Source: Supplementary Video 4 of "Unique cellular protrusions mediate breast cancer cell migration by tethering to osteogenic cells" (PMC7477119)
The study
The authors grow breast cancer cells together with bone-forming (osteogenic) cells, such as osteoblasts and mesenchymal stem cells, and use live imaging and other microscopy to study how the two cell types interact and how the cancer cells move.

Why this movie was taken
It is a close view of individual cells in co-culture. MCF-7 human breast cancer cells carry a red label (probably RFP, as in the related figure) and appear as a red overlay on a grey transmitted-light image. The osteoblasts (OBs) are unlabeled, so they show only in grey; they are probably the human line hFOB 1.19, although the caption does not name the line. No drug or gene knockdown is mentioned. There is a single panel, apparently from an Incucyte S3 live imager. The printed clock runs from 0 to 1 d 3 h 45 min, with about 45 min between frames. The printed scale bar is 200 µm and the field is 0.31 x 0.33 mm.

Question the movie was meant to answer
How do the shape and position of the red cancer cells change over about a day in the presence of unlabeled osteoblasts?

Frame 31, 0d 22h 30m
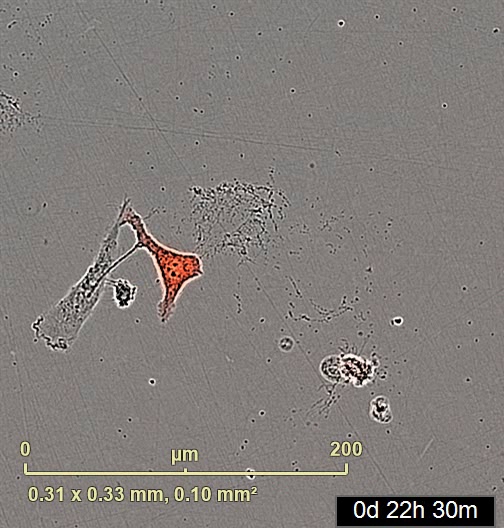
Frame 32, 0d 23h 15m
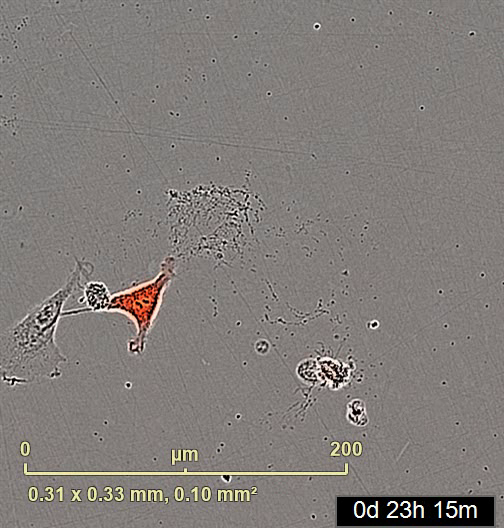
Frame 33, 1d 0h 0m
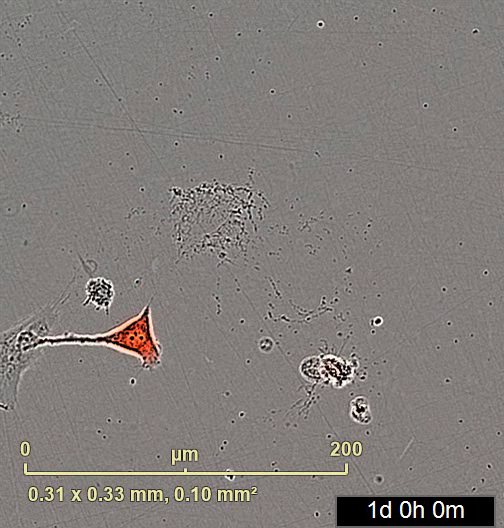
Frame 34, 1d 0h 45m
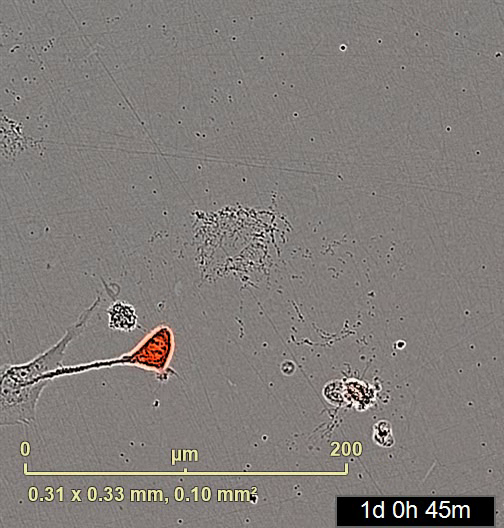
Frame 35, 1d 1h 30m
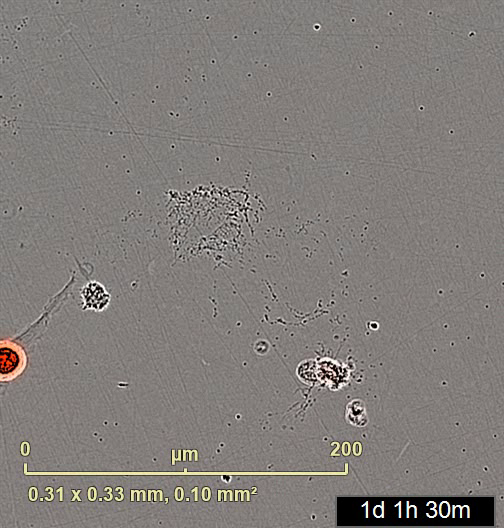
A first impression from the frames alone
Cancer cell jumps about 75 µm along the line of a heterotypic strand and becomes a sphere. Seen: the MCF-7 cell is held by a knobbed foot at 1 d 0 h 45 while a strand over 50 µm long runs to the osteoblast. One interval later the foot and strand are gone, and a compact bright-rimmed sphere sits about 75 µm away along the strand's line, near where it crossed the osteoblast. Before contact, net nuclear displacement was only about 20 µm in 18 h. Inference: lengthening loads an elastic or contractile link, failure of the last substrate adhesion releases it, and the cell is reeled onto its neighbour. This would be load-and-release transport by another cell type rather than crawling. A similar release and rounding in Supplementary Video 5 suggests it is repeatable.

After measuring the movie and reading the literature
Tethered cancer cell lets go, is carried off
One breast cancer cell, joined by a long strand to a departing bone-forming cell, lost its last visible grip on the dish and turned up within 45 minutes as a ball about 75 µm away near the far end of the strand; the paper already shows this as abrupt co-migration, and the force behind it is untested.

What is missing comes first: no fast imaging, strand cutting, force inhibition or reliable count of jumps in untethered cells exists here, so the cause of this one event is untested. Automatic linking, in monoculture as well as co-culture, returned many long steps that look like mismatches and could not serve as a control.

The event is real. One MCF-7 cell spends 18 h nearly in place, with a net shift of about 25 µm. An osteoblast touches it and leaves, and the strand between them lengthens from about 31 to 71 µm in 90 min. The cell is already shifting during this pull, by 20 and 23 µm per interval. At 1 d 0 h 45 min it keeps one small foot on the dish. One frame later foot and strand are gone and a bright-rimmed sphere lies 73-75 µm away, near the osteoblast end of the strand. Its largest earlier step was 27 µm.

Loss of an anchor followed by transport along the tether fits, but 45 min intervals hide the course. Video 5, at 15 min, holds one comparable event: a cell moves about 56 µm in 75 min in several steps, its strand seems to shorten, and it is round on arrival. This argues against one large snap, not against small slips. Video 6 holds one cell that slides slowly along its strand, at most 38 µm in 45 min, and rounds only hours later on the osteoblast. In Video 3 one strand is lost and the cancer cell stays behind. So 1 of 5 other movies repeats the sequence, two show different outcomes, and two could not be tested.

Rounding is not proof of release under load. One Video 5 cell with no visible strand rounds in about an hour, beginning before osteoblast contact, and moves about 8 µm. The two-lobed body at the end of Video 4 could be a division or two cells; I could not tell.

The source paper already reports the event: Fig. 2b prints these frames, and the text says tethers in some cases lead to co-migration 'in an abrupt manner'. Of the main figures I opened only Fig. 2. The nearest mechanistic precedent opened is slingshot migration by matrix recoil (PMC6414652); carriage of gastric cancer cells by mesenchymal cells is also known (PMC4854412). Left as new are the measured displacement and an unproven recoil idea that the better-sampled movies do not favour.

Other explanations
1. One fast elastic recoil of a loaded strand (about 12%): fits SV4, whose 45 min gap cannot exclude it; the 1 SV5 and 1 SV6 events are spread over several frames.
2. Cell detaches, then is carried by osteoblast movement rather than strand shortening (about 15%): the osteoblast body is off field in SV4 frame 35, so its own displacement was not measured.
3. Drift and chance landing (about 5%): landing near the strand's end argues against it.
4. A different red cell from the edge (about 4%): only one red body is in frame 35 and the original spot is empty, but the gap prevents proof.
5. Other, including registration error (about 4%): fixed debris was matched.
Separate question, what triggered release: spontaneous or pre-division rounding rather than load (about 35%). For: 1 SV5 cell without a visible strand rounds over frames 82-87, beginning before osteoblast contact; the two-lobed SV4 body 2 h 15 min after the sphere could be a division. Against: it could be two cells, and the main SV5 rounded cell is a single sphere in all frames viewed after rounding. The strandless cell moved only about 8 µm while rounding (frames 81-86), so in that 1 cell rounding alone did not give a large move; a further step of about 12 µm came with osteoblast contact.

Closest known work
PMC7477119 (opened, source): same cell, same frames, same claim of abrupt tethered co-migration; what is left is a measured displacement and a comparison of its time course across the videos. PMC6414652 (opened, passages): mesenchymal cells stretch matrix fibres, trailing adhesions fail, and recoil carries them forward ('slingshot migration'); same load-and-release idea, but the spring is matrix, with no second cell. PMC4854412 (opened, passages): MKN45 gastric cancer cells travel in contact with more mobile mesenchymal cells, about ten times farther than alone; no long strand or release in passages read. PMC5831988 was tried as a lead and is not in the open collection, so unread.

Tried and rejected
Automatic linking of red cells in SV1 and SV2 as untethered and co-culture controls: 5-10% of links exceeded 50 µm in both, including monoculture. This nominally goes against jumps being tether-specific, but many of these links pair cells of very different area in crowded fields, and the SV2 region inspected had no clear single jump; I did not check SV1 links by eye. So the control is missing, not negative. Phase correlation for drift gave inconsistent shifts and was replaced by debris matching. Lobe-volume test for division: circle fit residual 3.6 px, no conclusion. SV5 and SV6 tracks are not cumulatively drift corrected; SV5 frame shifts were up to about 1.75 px (1.1 µm).

